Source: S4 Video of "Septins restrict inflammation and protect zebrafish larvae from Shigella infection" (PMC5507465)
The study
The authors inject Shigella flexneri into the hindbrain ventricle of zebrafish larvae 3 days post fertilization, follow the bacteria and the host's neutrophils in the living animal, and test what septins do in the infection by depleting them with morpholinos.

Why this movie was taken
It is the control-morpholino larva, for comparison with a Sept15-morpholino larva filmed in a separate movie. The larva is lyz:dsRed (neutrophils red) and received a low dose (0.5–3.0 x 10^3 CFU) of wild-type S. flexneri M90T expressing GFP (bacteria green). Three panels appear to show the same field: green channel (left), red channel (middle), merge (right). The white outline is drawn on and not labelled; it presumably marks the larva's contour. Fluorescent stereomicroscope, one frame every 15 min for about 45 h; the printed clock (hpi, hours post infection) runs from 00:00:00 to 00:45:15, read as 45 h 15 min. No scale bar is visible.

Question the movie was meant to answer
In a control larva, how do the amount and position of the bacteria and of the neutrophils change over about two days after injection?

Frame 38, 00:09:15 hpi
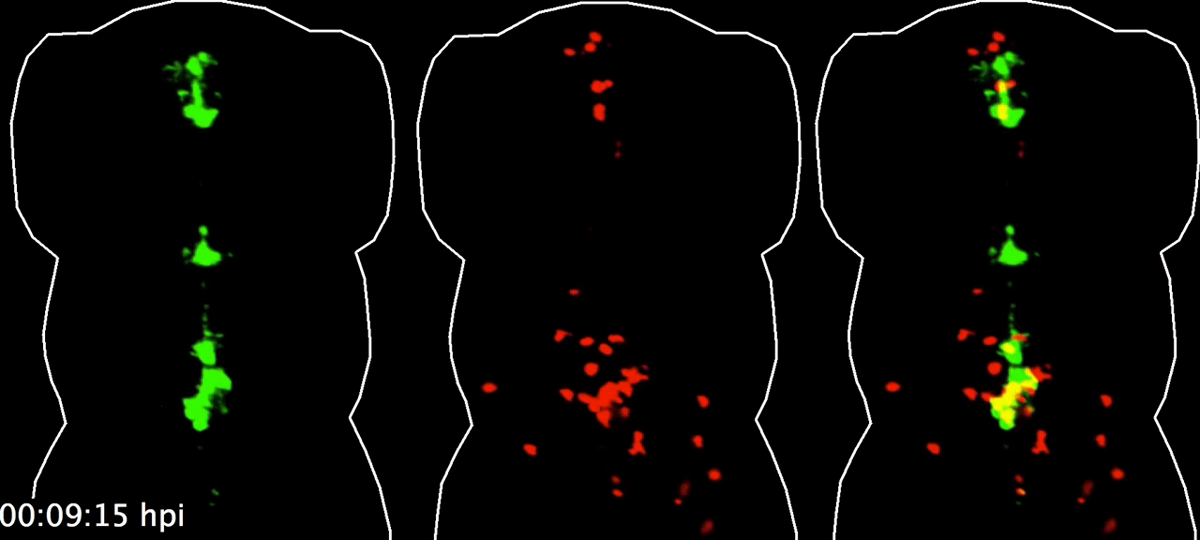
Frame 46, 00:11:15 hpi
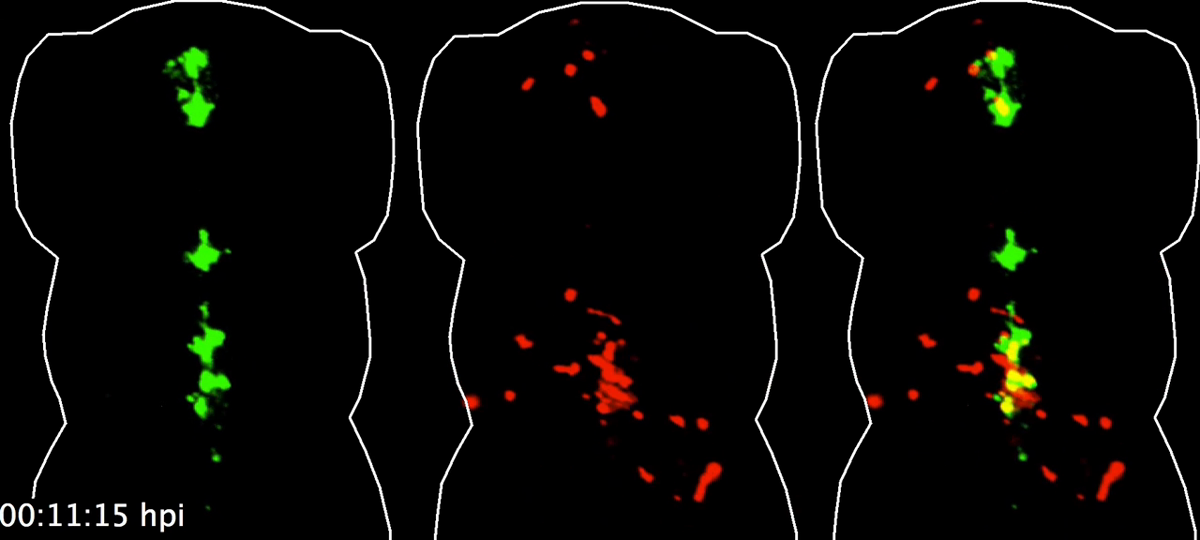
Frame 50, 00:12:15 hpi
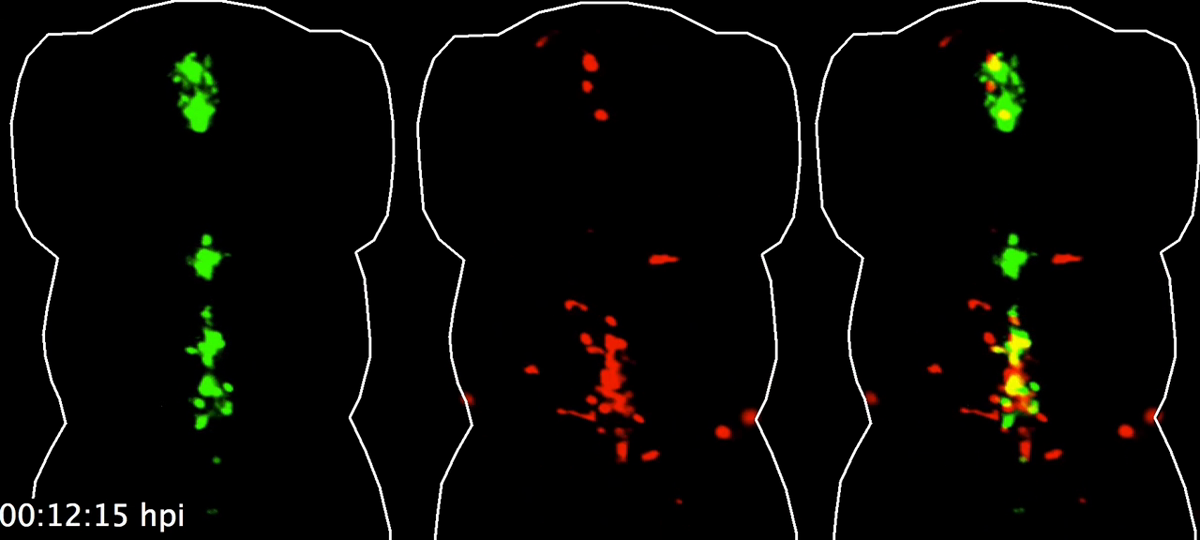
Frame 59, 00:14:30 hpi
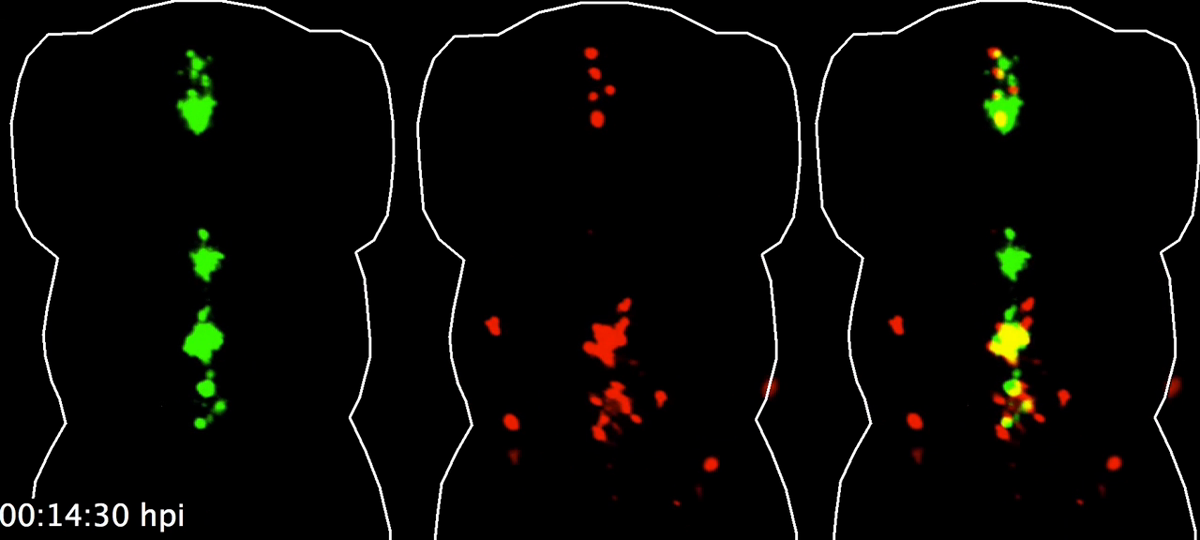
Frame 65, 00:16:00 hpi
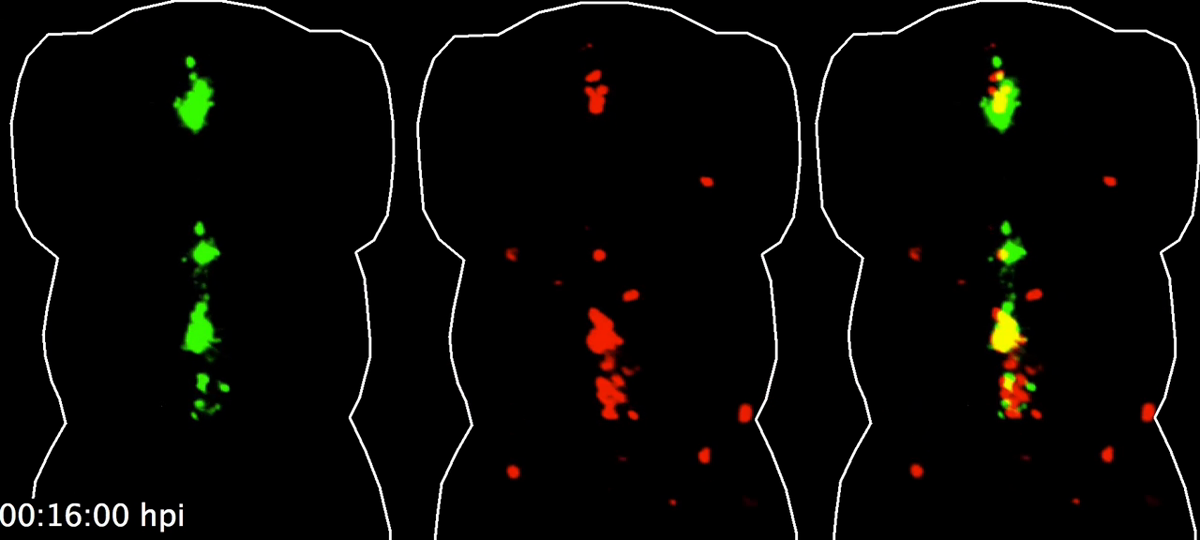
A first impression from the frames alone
Middle bacterial deposit stays nearly constant in extent for hours with almost no neutrophil contact. Frames: from about 7:45 to 14:30 the middle deposit keeps a compact, star-like shape and changes little in area. Neutrophils make only brief visits. One cell crosses it at 15:00-16:45, and its clear gain comes only at about 18:00, when the rear forward lobe loses a similar area. The rear deposit had expanded strongly by 8:15 while already covered by neutrophils. Established: free Shigella in a permissive site should divide many times in this interval. Inference: something other than visible neutrophils may hold the middle deposit in check, such as unlabelled macrophages, confinement in a narrow space, nutrient limitation or non-growing bacteria. This would mean neutrophil cover alone does not set local bacterial growth. The main caveat is that display saturation or growth in depth could hide an increase.

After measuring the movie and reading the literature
Shigella clump grows slowly while neutrophils ignore it
In one zebrafish larva, a clump of Shigella in the middle of the brain was touched by neutrophils in only 3 of the first 60 frames (about 15 hours); it grew early and then more slowly, but overexposed pixels and unlabelled macrophages mean the movie cannot show what, if anything, held it back.

The cause of the slow growth cannot be tested here: there is no unsaturated stack, no macrophage label and no second control larva showing this deposit. What follows concerns one deposit in one larva.

Three clumps of green Shigella lie along the midline. Neutrophils swarm the rear clump from about 5-6 h, visit the front one and leave the middle one alone: neutrophils overlap it in 3 of the first 60 frames, and otherwise the nearest is 7-60 pixels away in the frames checked. Cover returns for good from about 18:30. This part is firm.

'Nearly constant' is too strong. The middle clump about doubled in clipped signal by 7:45 without neutrophil cover, then kept rising: area +27%, clipped core +60%, clipped sum +31% by about 14:30. It slowed from about 0.2 to 0.02-0.09 doublings per hour. Between 35 and 45% of its pixels are at the display ceiling. Clipping unsaturated signal from the Sept15 movie made a real 1.6-fold rise look much like this. The late gain at 18-19 h is partly the rear lobe reaching into the middle zone.

Does something other than neutrophils hold it? The evidence is split. The middle was slower than the front in 4 of 6 two-hour windows and slower than the rear in 2 of 6. In the Sept15 larva one uncovered midline clump grew slowly (0.12 doublings per hour), the other faster later (0.36). Macrophages are invisible here; another movie shows them early on the bacteria, and a control confocal movie shows bacteria-packed bodies without the neutrophil marker, of unknown identity. Macrophage depletion did not change whole-larva counts in the paper's tests.

Does neutrophil cover set growth? Rate and cover are negatively related in each clump (-0.59 to -0.92), as ordinary control predicts, but rate falls with time just as strongly and the link drops to -0.41 once time is removed. For the reader: the middle slowed at near-zero cover, and the rear grew under 0.1-0.4 cover. The middle also barely fell at 20-22 h under about 0.4 cover.

Fig 2D shows this larva's bacteria at 0, 24 and 48 h only; other figures viewed give whole-larva data or hindbrain close-ups, and I found no comparison of clumps. The nearest opened paper is E. coli controlled without contact in the notochord. New is only the neglected clump itself: real, single-animal, cause undecided.

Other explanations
1. Saturation and growth in depth hide ordinary growth (about 25%). For: 35-45% clipped pixels; clipped measures under-report growth. Against: front and rear, also clipped, visibly spread; the middle's own clipped core rose only 60%.
2. Unlabelled macrophages hold it (about 15%; part of the best explanation's list of limits, counted within it). For: S1 shows macrophages arriving first on the bacteria; S6 shows round, bacteria-packed, dsRed-negative bodies, one dispersing between about 7:20 and 8:00. Against: the paper says S. flexneri grows in macrophages and kills them; macrophage ablation did not change CFU (high dose), nor did Irf8 depletion in Sept15 morphants. Identity of the S6 bodies unknown; no movie shows macrophages on the middle deposit.
3. Action of nearby neutrophils without contact (about 5-8%). For: known for E. coli in the notochord (PMC6049935). Against: neutrophils gather at the rear; no oxidant readout.
4. Non-growing or dead bacteria (about 5%). Against: about doubled by 7:45.
5. Bacteria moving between deposits: likely for part of the 18-19 h jump, weak for 7:45-14:30.
6. Time alone (all deposits slow with age; nutrient or host change). For: rate falls with time in all three. Not separable from cover here.
Projection can fake contact but not its absence.

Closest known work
Nearest opened: PMC6049935, E. coli in the zebrafish notochord controlled by neutrophils that cannot reach it, via superoxide, macrophages dispensable. Same: bacteria restrained without contact. Differs: tissue, species, massive surrounding recruitment, killing within 24 h. Left as new: a Shigella deposit in the brain ventricles bypassed by neutrophils in 57 of 60 frames while a neighbouring one is swarmed (one larva).
PMC5507465 (source, opened): same movie; no per-deposit account.
PMC3764221 (opened): S. flexneri inside macrophages and non-immune cells, neutrophils scavenging them; no deposits compared in the passages read.
PMC10582909 (opened): S. sonnei replicates 0-24 h, clears, then persists with 40% of signal in macrophages; other species, days later.
PMC10184671 (opened): automated burden and neutrophils in HBV; fluorescence weakly matches CFU (R^2 about 0.50), which supports caution.
PMC5196024 (opened): hindbrain Shigella with leukocyte depletion; whole-larva.
PMC7035342 and PMC6980646: abstracts only.

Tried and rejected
Gaussian extrapolation of clipped peaks: 0.090±0.009 doublings/h for the middle at 7:45-14:30, but in the S5 clip test it can fall while true signal rises, so not used. Scaling one early frame: matches the clipped core at k about 2-3 but not the area. My earlier reading that cover tracks decline in all deposits was narrowed: time explains as much, partial correlation -0.41. My earlier statement that the middle was slower than the front was narrowed to 4 of 6 windows. S6 dispersed rods as uncontacted controls: contact history and focus not separable. S1 for macrophages on a middle deposit: field does not isolate it. Movies S3, S7, S8, S9 not opened.

